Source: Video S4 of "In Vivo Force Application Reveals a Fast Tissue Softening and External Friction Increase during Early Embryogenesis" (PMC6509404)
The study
The authors pull on a single magnetic bead placed in a cell of a living Drosophila embryo and use the resulting deformation to measure mechanical properties of the blastoderm during cellularization, when cell membranes extend basally into the embryo. They also test drugs acting on the cytoskeleton.

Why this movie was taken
To view the blastoderm surface and the surrounding vitelline envelope from the side; no bead is pulled here. Confocal XZ (transverse) views of the ventral blastoderm. Three stacked panels: WT (top), Colcemid (microtubule drug, middle), Y27632 (rho-kinase inhibitor, bottom); drugs were injected in early cellularization. Magenta: GAP43-mCherry, cell membranes. Green: Sqh-GFP, myosin. Blue: autofluorescence of the vitelline envelope. Frames are 2 min apart; 0 min is the beginning of gastrulation. Each panel has its own clock, starting at -38 (WT), -30 (Colcemid) and -50 min (Y27632); only the Y27632 panel still has an image in the last frame. Scale bar 5 µm.

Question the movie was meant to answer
What does the apical cell surface look like next to the vitelline envelope over time, and does this differ between untreated and drug-treated embryos?

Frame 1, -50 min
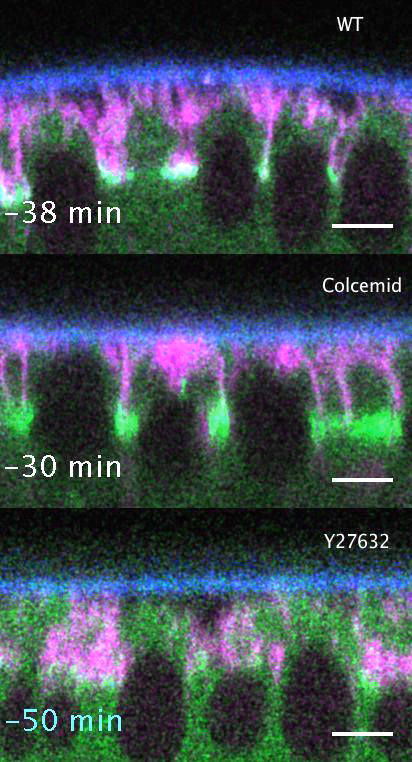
The ventral blastoderm is a syncytium being divided into cells. Plasma membrane, marked by GAP43, grows down between the nuclei, which appear as dark, unlabelled ovals. Myosin II (Sqh) gathers at the furrow tips, where in normal embryos it forms a basal actomyosin network whose rings later narrow the cell bases. Microtubules running basally around the nuclei support membrane delivery, and Rho-kinase activates myosin by promoting phosphorylation of its light chain, Sqh. The cells' apical faces lie beneath the rigid vitelline envelope, so the comparison asks whether they stay close to it, and keep the same surface form, without microtubules or Rho-kinase activity.

All three embryos are mid-cellularization, with furrows roughly 7–8 µm deep and still open below. Untreated and Colcemid cells concentrate myosin at the furrow tips; the broader membrane patches are probably cell borders cut obliquely. Under Y27632, myosin is mostly diffuse in the cytoplasm with only faint enrichment at the tips, as expected if Rho-kinase is already inhibited. Apical membrane is abundant and uneven in the untreated cells, probably folds and microvilli holding reserve surface, and most of it lies close under the envelope. A small dark pocket, about 2 µm wide, opens beneath the envelope in both the untreated and the Y27632 embryo, probably a local dip between cells, so such dips do not require Rho-kinase inhibition. The clocks differ, so the panels are not matched in time before gastrulation.

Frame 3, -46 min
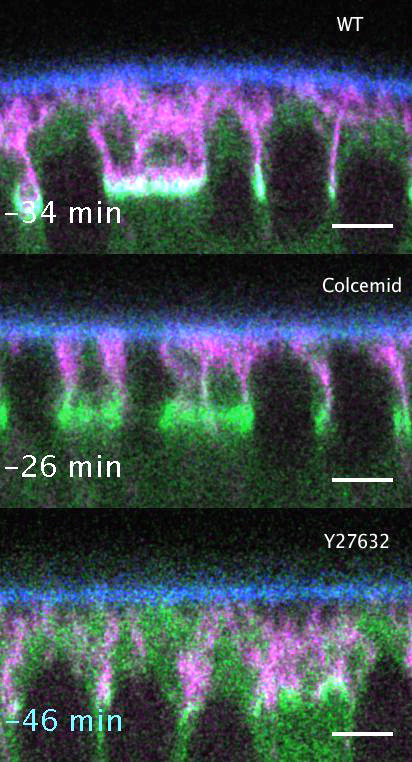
Cellularization is progressing slowly in the untreated embryo. Its furrow tips have gone about 1 µm deeper in 4 min, and myosin still sits right on the leading membrane. The short myosin patches between nuclei now read as one continuous basal band, probably because the section runs along a cell border rather than because new myosin assembled.

The Colcemid front has barely moved. Myosin still accumulates strongly there, so this recruitment doesn't appear to need intact microtubules. Membrane signal thins out above the thick myosin band, which would fit poor membrane delivery to the furrows. Nuclei also lie almost against the apical surface, with little of the cytoplasmic cap seen in untreated cells, probably because microtubules normally help position them.

With Rho-kinase inhibited, myosin lines some furrow tips in thin, uneven arcs but remains largely cytoplasmic. The dark pocket beneath the envelope has gone, so it was transient or left the section. No sustained apical separation has appeared in any embryo.

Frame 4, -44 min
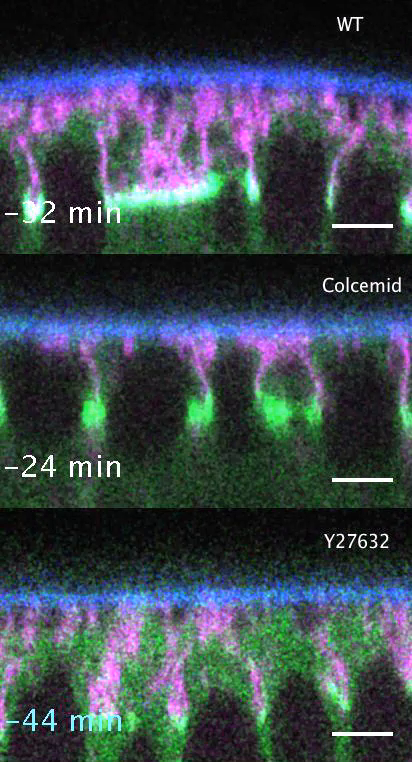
The untreated furrows are still lengthening slowly: their tips have moved about another 0.5 µm inward and are now about 10 µm below the envelope, with myosin tight against the leading membrane. The Colcemid front remains near 7 µm, despite being closer to gastrulation on its own clock. That supports slowed furrow growth, probably because vesicle delivery along microtubules is impaired.

Colcemid myosin has gone from broad bands to compact masses at individual furrow tips. The nuclei and borders in view changed too, so the section probably now crosses furrows instead of running along them; this needn't be contraction. Thin membrane can now be traced down to most masses, so the earlier thinning above the band is weaker evidence for poor delivery. Apical membrane is sparse over the nuclei, which still sit high.

With Rho-kinase inhibited, furrows persist and seem slightly deeper, although myosin enrichment at the tips is weak. Nuclei lie beneath a thick cytoplasmic cap, the opposite of Colcemid. All three apical surfaces remain close to the envelope.

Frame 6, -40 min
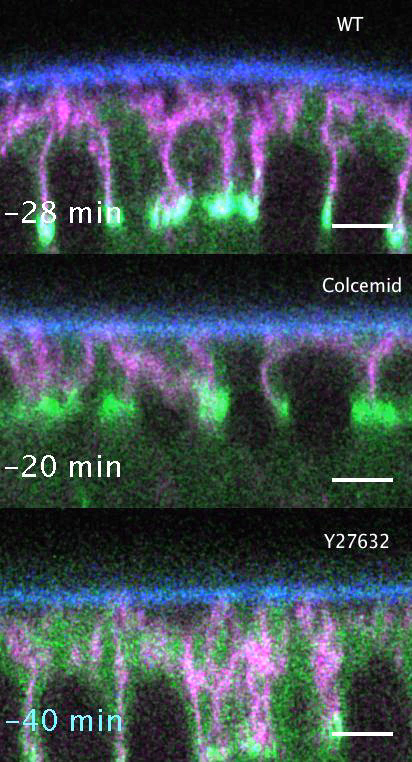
Untreated furrows are speeding up while the Colcemid front stays stalled. Untreated tips gained more than 1 µm in the last 2 min, against about 0.5 µm per 2 min before, and now lie about 11–13 µm below the envelope with myosin still on the leading membrane. This may be the onset of the fast phase of cellularization known from other work. The continuous basal band gives way to separate myosin clusters just as new borders come into view, so the section probably now crosses furrows; this is not evidence of ring contraction.

Under Y27632, furrows have gained roughly 2–3 µm and run to the bottom of the view, although myosin enrichment at their tips remains weak and patchy. Strong myosin accumulation therefore seems dispensable for inward growth, fitting growth driven largely by membrane addition. In the Colcemid embryo, tips stay near 7 µm despite dense myosin, which strengthens the link to impaired microtubule-based delivery.

A shallow dark gap, a few micrometres wide, reappears beneath the envelope under Y27632, and smaller ones lie over untreated cells. Similar gaps have come and gone, so these are probably local dips in the apical surface rather than lasting detachment.

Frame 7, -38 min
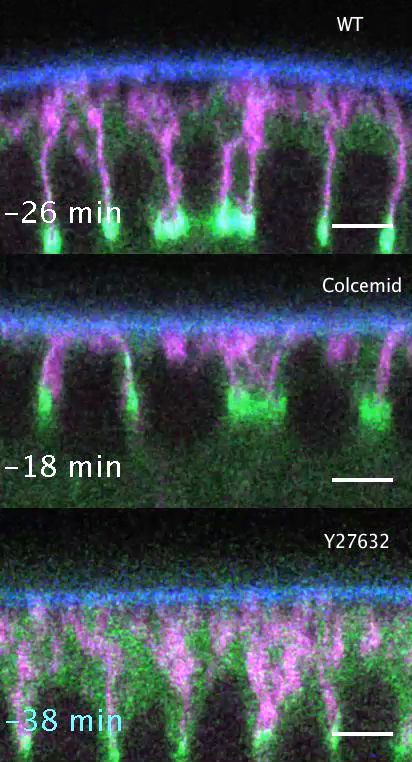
Untreated furrows are now growing quickly: the myosin-capped tips in mid-field have moved down about 1.5 µm in 2 min, putting the front roughly 12–14 µm below the envelope. Myosin still caps each tip, and the bases remain open.

Under Y27632, tips lie at a similar depth, about 12–13 µm, with little clear advance over these 2 min. Most now carry a small, discrete myosin focus. Inhibition is therefore probably partial, or other kinases sustain some recruitment; Drak, for example, phosphorylates Sqh during cellularization [PMC4825652]. This tempers the earlier inference: growth tolerates weak myosin enrichment, but this embryo does not test growth without myosin.

Colcemid tips remain near 7 µm, and the nuclei extend below them, so furrow growth has not caught up with nuclear length. Short membrane patches above some nuclei lack myosin and are probably apical folds or grazed borders, since the section has shifted again.

The gap under Y27632 has closed, supporting a transient dip. Untreated cells now show several dark clefts beneath the envelope, about 1–2 µm wide and deep, over roughly a fifth of the section. Their apical surface is probably dipping between membrane folds as the furrows draw membrane inward, though a shift of section could also bring clefts into view.

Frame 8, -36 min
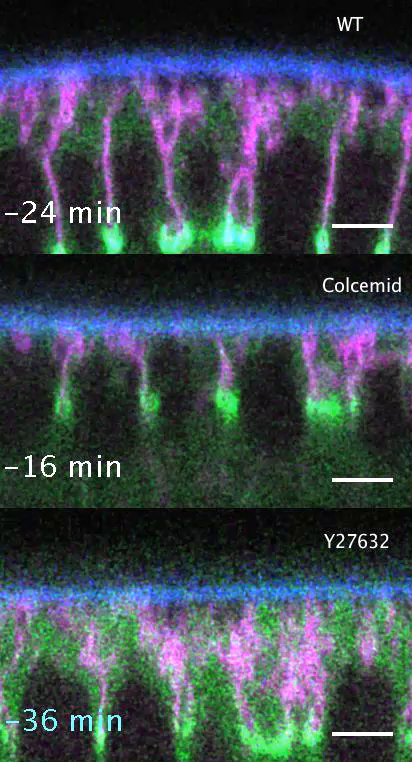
Untreated furrows are in rapid growth: the mid-field myosin caps have moved down about another 1.5 µm, to roughly 14 µm below the envelope, and the outermost tips are reaching the bottom of the view. The front advanced at about 0.3 µm/min until -30 on this embryo's clock and at about 0.7 µm/min since, more than a twofold increase. That matches the slow and fast phases known from other studies, in which the fast phase's top speed is about 2.4 times that of the slow phase [PMC5786337]. Membrane remains folded and branched apically while the lateral walls are thin and straight, consistent with an apical reserve still available to supply growth.

Colcemid tips stay near 6–7 µm, with myosin still concentrated on them. Different borders are in view, so the changed spacing reflects a shifted section, but the stall holds across sections and this front shows no such acceleration.

Under Y27632, myosin now forms a curved basal band joining neighbouring furrows at about 12–13 µm. With no nucleus above it, this is probably a cell border cut lengthwise. It shows that residual myosin can line the membrane front, supporting partial inhibition rather than new contraction. Untreated clefts beneath the envelope have shrunk to small pockets, and the other two apical surfaces remain close to it.

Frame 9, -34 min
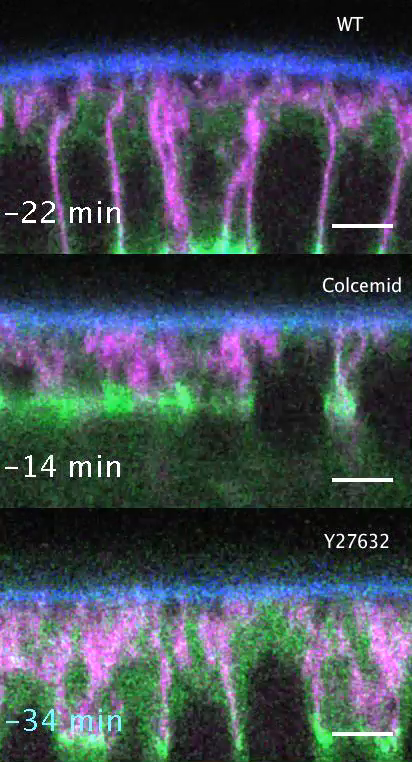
Untreated furrows are still extending basally and have carried most of their myosin caps out of view. Lateral membranes now run straight to the lower edge, at least 14–15 µm below the envelope, leaving only a mid-field strip of myosin in sight. That myosin is leaving with the advancing front, not disassembling, so later tip depth and basal closure can't be judged here.

Colcemid furrows remain stalled near 6–7 µm, 14 min before gastrulation. Myosin reads as a band on one side and a single furrow-tip mass on the other, as expected if the section follows one border and crosses another. Both sit at the same depth, so the whole front is held up.

Under Y27632, tips keep small myosin foci near 12–13 µm, with no clear advance since -38 min. Growth may have slowed, which tempers the earlier statement that these furrows keep lengthening, although the section shifts. All three apical surfaces still lie close to the envelope.

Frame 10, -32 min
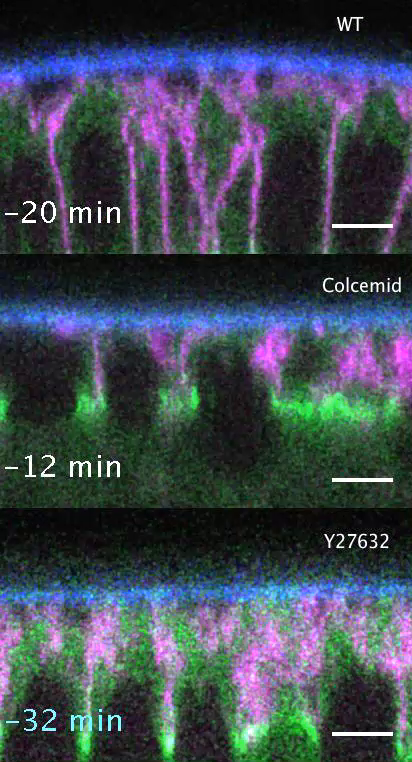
Untreated furrows keep lengthening. The broad myosin strip seen mid-field 2 min ago has passed below the view, leaving only faint traces on a few tips about 15 µm down, while thin lateral walls run straight to the lower edge. This confirms that the myosin is leaving with the membrane front. Apical membrane is still folded, so some reserve probably remains.

Colcemid furrows remain held at about 7 µm with 12 min left before gastrulation, and one nucleus reaches some 4 µm below them. Myosin now appears as two spots flanking one furrow base, perhaps the sides of a widened furrow canal or two neighbouring borders; the section has shifted again, so this needn't be rearrangement.

Under Y27632, myosin-tipped furrows reach about 13 µm, at most slightly deeper, close to the lower edge of view.

A shallow dark pocket about 2 µm wide lies beneath the envelope again in the untreated embryo, another sign that small local dips needn't be a drug effect. Elsewhere the apical surfaces remain close to it.

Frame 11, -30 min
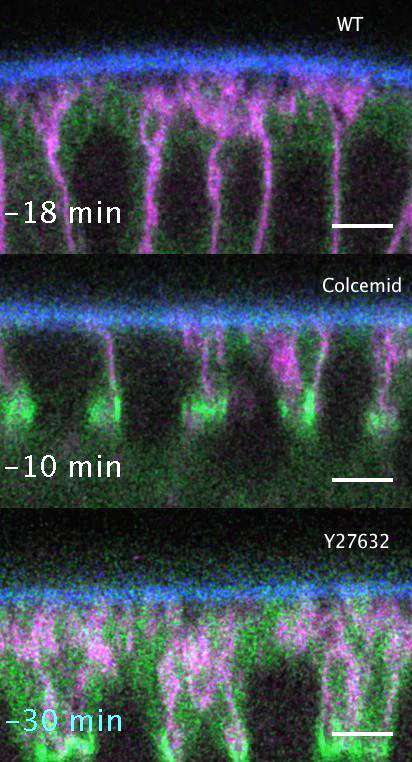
Untreated furrows have now carried essentially all their myosin out of view: the last traces at the lower edge have gone, and the lateral walls run past about 15 µm as single thin lines. Apically, membrane is still folded and some walls fork just below the surface, so the reserve doesn't look exhausted. The dark pocket has closed, showing that such dips are transient here too.

Colcemid furrows show the first hint of advance, 10 min before gastrulation: their myosin masses now lie at about 7.5–8 µm, roughly 0.5 µm deeper than 2 min ago. The gain is small enough that a shifted section could contribute. Each of several neighbouring furrows ends in a myosin mass at a similar depth, and thin membrane descends to it. Some masses are 2–3 µm wide or two-sided beneath a single membrane, probably widened furrow canals. The furrows have thus formed and recruited myosin but lengthened very little over 20 min.

Under Y27632, the front stays near 13 µm. Myosin again joins neighbouring furrows basally, probably along lengthwise-cut borders, supporting partial inhibition. All three apical surfaces remain close to the envelope.

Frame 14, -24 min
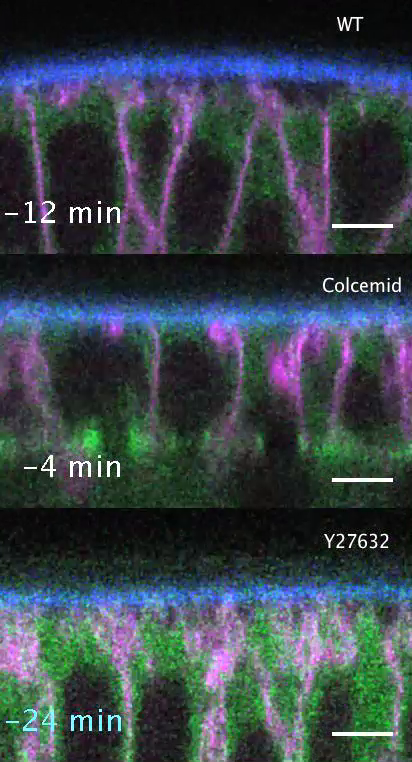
Furrow growth has resumed in the Colcemid embryo. Its myosin-marked front moved from about 7.5–8 to 10.5 µm in 6 min, a steady 0.5 µm/min and not far below the untreated fast rate, and thin membrane reaches it. The earlier stall was therefore a long delay, not a permanent block. This fits inhibitor studies in which microtubules were needed for membrane growth early but not late in cellularization [PMC4011086]; apical membrane reserve or remaining traffic may feed the late growth. Furrows are still short 4 min before gastrulation. Myosin at the front is now weaker and more spread out, through redistribution or a shifted section; normal embryos also lose tip myosin late in cellularization [PMC8081525].

Untreated cells carry less folded apical membrane, and their walls begin nearer the surface as thin single lines, probably because the reserve is being spent on lengthening. Some walls tilt and converge, suggesting tapered or obliquely cut cells. A dark gap several micrometres wide lies beneath the envelope on one side and recurs over several minutes, longer than earlier dips.

Under Y27632, furrows carry nearly all their myosin foci past the lower edge, so growth probably continues, although the tips were already within about 1 µm of it. Apical membrane remains dense and, like Colcemid's apical surface, close to the envelope.

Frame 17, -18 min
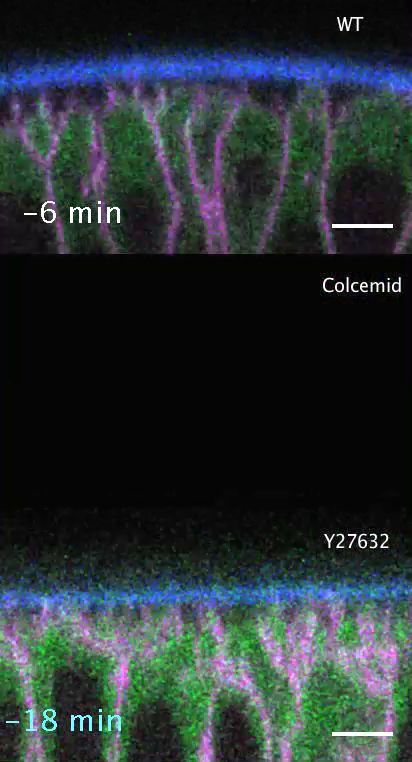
Untreated cells are pulling away from the envelope at their borders as gastrulation nears. Their apices have become domed, with dark clefts where neighbours meet. By -6 min shallow gaps 1–2 µm deep, crossed by thin membrane strands, lie under roughly a quarter of the envelope, while the remaining apices stay close to it. Clefts covering nearly as much of the section appeared at about -26 and closed again, so these need not be lasting either. Spent apical membrane reserve and growing cortical tension probably round the apices; fluid presumably fills the clefts. Sqh shows no clear apical build-up yet, so constriction isn't evident; the closer wall spacing may come from the shifted section.

The Colcemid embryo reached gastrulation onset with furrows only about 11–13 µm deep, having gained another 1–2 µm since -4 min; growth was still under way, with weak myosin at the front and leaning lateral walls. Its apical surface stayed near the envelope and shows no comparable wide gap, although dark nuclei lying just beneath could hide small clefts. A bright spot at 0 min appears in both the myosin and envelope signals, so it is probably autofluorescent. That series has now ended.

Rho-kinase-inhibited cells keep dense, folded apical membrane close to the envelope, but at -18 min they are at an earlier stage, when untreated cells were also close.

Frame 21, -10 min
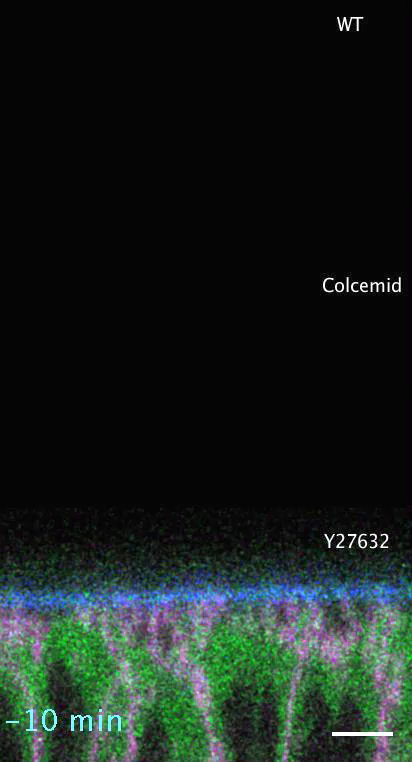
Untreated cells largely close the gaps beneath the envelope before gastrulation: only local clefts remain at -4 min, most apices lie against it by -2 min, and small clefts persist at 0. The gaps at -6 min were therefore not lasting detachment. Rounded apices may flatten again as cortical tension or fluid pressure changes, though the section also moved to other cells. Lateral walls now tilt and meet within a few micrometres of the surface, enclosing wedge-shaped profiles, with nuclei at varied depths; cells are probably leaning or being cut obliquely. Sqh shows no clear apical build-up at 0 min, so constriction is not evident when this series ends.

Rho-kinase-inhibited cells still carry a dense apical membrane layer, a few micrometres thick, close to the envelope at -10 min. Untreated cells had smoother apices and a local gap by about -12 min, so at similar stages this embryo retains more folded membrane. In other work the normal surface becomes smooth by the end of cellularization [PMC4011086], so persistent folds would be a departure. That fits slower use of the reserve or weaker cortical tension. Myosin remains mostly cytoplasmic, supporting sustained inhibition.

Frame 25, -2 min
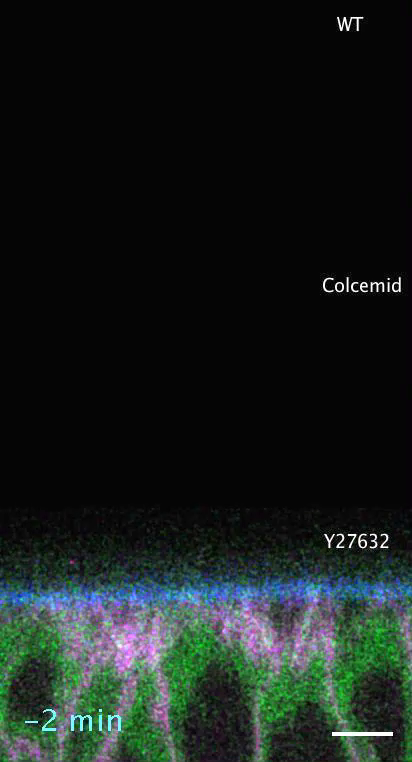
Apical membrane in the Rho-kinase-inhibited embryo is becoming less uniform as gastrulation nears. The shallow layer seen at -10 min gives way to thick, membrane-rich patches reaching about 5–6 µm below the envelope, set between rounded apices whose cytoplasm still comes close to it. Over one patch a dark pocket stays in roughly the same place throughout, deepening from about 1–2 µm to 3–4 µm by -4 min and still open at -2 min. Some borders or narrow cell profiles therefore dip locally, for longer than the brief pockets seen early in this embryo, while most of the surface stays close to the envelope.

Unlike the smoother untreated apices at this stage, these dips are lined with abundant membrane. It is probably folded, supporting incomplete use or smoothing of the apical reserve, but the patches sit above single lateral walls, so borders cut obliquely near the surface could add to them. Uneven cell height or fluid trapped beneath the envelope could deepen the dips. Myosin remains largely cytoplasmic with no apical accumulation, so active constriction is an unlikely cause. Furrow tips are out of view.

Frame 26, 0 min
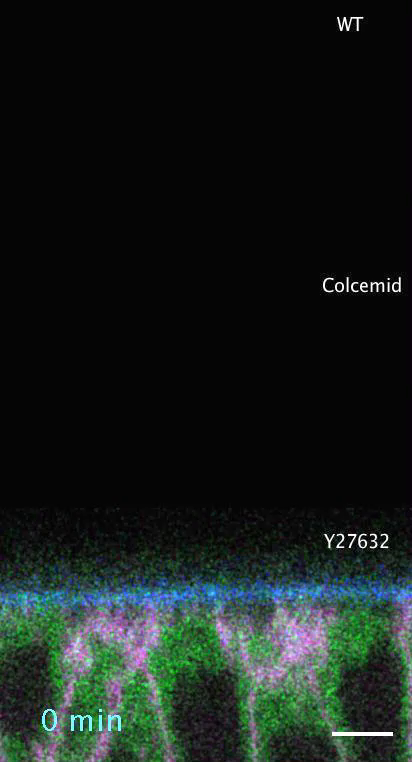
The Rho-kinase-inhibited embryo reaches gastrulation onset with membrane still heaped at its apical side. Dense GAP43 patches reach about 6–7 µm below the envelope, and one arches over a small cytoplasmic profile, probably a narrow or obliquely cut cell apex capped by folded membrane. Untreated apices were smoother at their own 0 min, so the contrast persists at matched stage. It fits an unspent membrane reserve or a weakly tensed cortex, though one section cannot separate these.

The pocket beneath the envelope is now broader and only about 2–3 µm deep, with myosin-containing cytoplasm just below it. Its earlier deepening was therefore not the start of progressive detachment; cytoplasm may have moved up, or the section shifted, since neighbouring nuclei also moved sideways. Broad neighbouring apices remain close to the envelope.

Myosin stays diffuse, without an apical band, so constriction is not evident. Across the movie, no embryo shows lasting, surface-wide separation, but the drugs differ in apical form and furrow growth.

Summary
Cellularization divides the syncytial blastoderm as plasma membrane (GAP43) grows inward between nuclei, fed by vesicle delivery and by folded apical membrane, with myosin (Sqh) on the leading edge. All times are on each embryo's own clock.

Untreated furrows deepened slowly from about 8 µm at -38 min to 10 µm at -30 (0.3 µm/min), then quickly to 14 µm at -24 (0.7 µm/min), carrying their myosin out of view by about -20. This is the slow-to-fast transition known from other work [PMC5786337]. Apical membrane meanwhile became smoother, probably as the reserve was used.

In Colcemid, myosin accumulated densely at the tips, yet furrows stayed near 7 µm from -30 to -12. They then grew at about 0.4–0.5 µm/min, reaching 10.5 µm by -4 and only 11–13 µm at gastrulation onset. Microtubules therefore appear necessary for timely growth, probably through membrane delivery, but less so late, as inhibitor studies also found [PMC4011086].

Under Y27632, furrows reached about 12–13 µm by -40 despite weak, patchy tip myosin, then probably slowed before leaving view. Apical membrane remained thick to 0 min. No embryo showed clear apical myosin accumulation, and basal closure was not visible.

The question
Partly answered. In all three embryos most apices lie close beneath the envelope, without lasting, surface-wide separation. Untreated apices are folded at -38 and -28 min, smoother and domed later. Shallow clefts come and go throughout, covering about a fifth of the section at -26 and a quarter at -6, and nearly all close by -2. Colcemid apices stay close through 0, with sparse membrane over many nuclei, though nuclei just beneath could hide small clefts. Under Y27632, dense apical membrane persists at -18 and 0, with small local pockets early and deeper ones in the last 8 min.

The drugs thus alter apical form more clearly than proximity. One embryo per condition, in shifting sections, cannot establish drug effects on gaps, and these images cannot distinguish true contact from a thin fluid film.

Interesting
1. Myosin recruitment and furrow growth separate: Colcemid furrows stall with dense tip myosin, while Y27632 furrows lengthen with little. Membrane supply may limit growth more than myosin does; RhoGEF2 knockdown likewise leaves tip myosin diffuse but furrow extension normal [PMC8081525]. Moderately sure, since inhibition looks partial. Colcemid might also raise Rho activity, and RhoGEF2 overexpression shortens furrows [PMC8081525]. Test: track vesicle delivery and tip depth in both drugs, and with the two combined.

2. Nuclei sit about 3 µm below the envelope in Colcemid, against about 5–6 µm in untreated cells and 6–8 µm under Y27632 early on. Microtubules probably hold nuclei away from the cortex; the Y27632 cap could reflect stage or altered cytoplasmic flow. Fairly sure for Colcemid, less for Y27632. Test: measure nuclear depth in 3D in stage-matched embryos, adding water-injected controls.

3. Apical membrane stays heaped under Y27632 at gastrulation onset, reaching 6–7 µm deep, although furrows have grown. Myosin-based tension may help smooth or use the reserve; impaired endocytosis is an alternative, and obliquely cut borders may thicken the patches. Moderately sure of the difference, unsure of its cause. Test: image microvilli by electron microscopy, measure cortical recoil after laser cuts, and follow endocytic uptake.

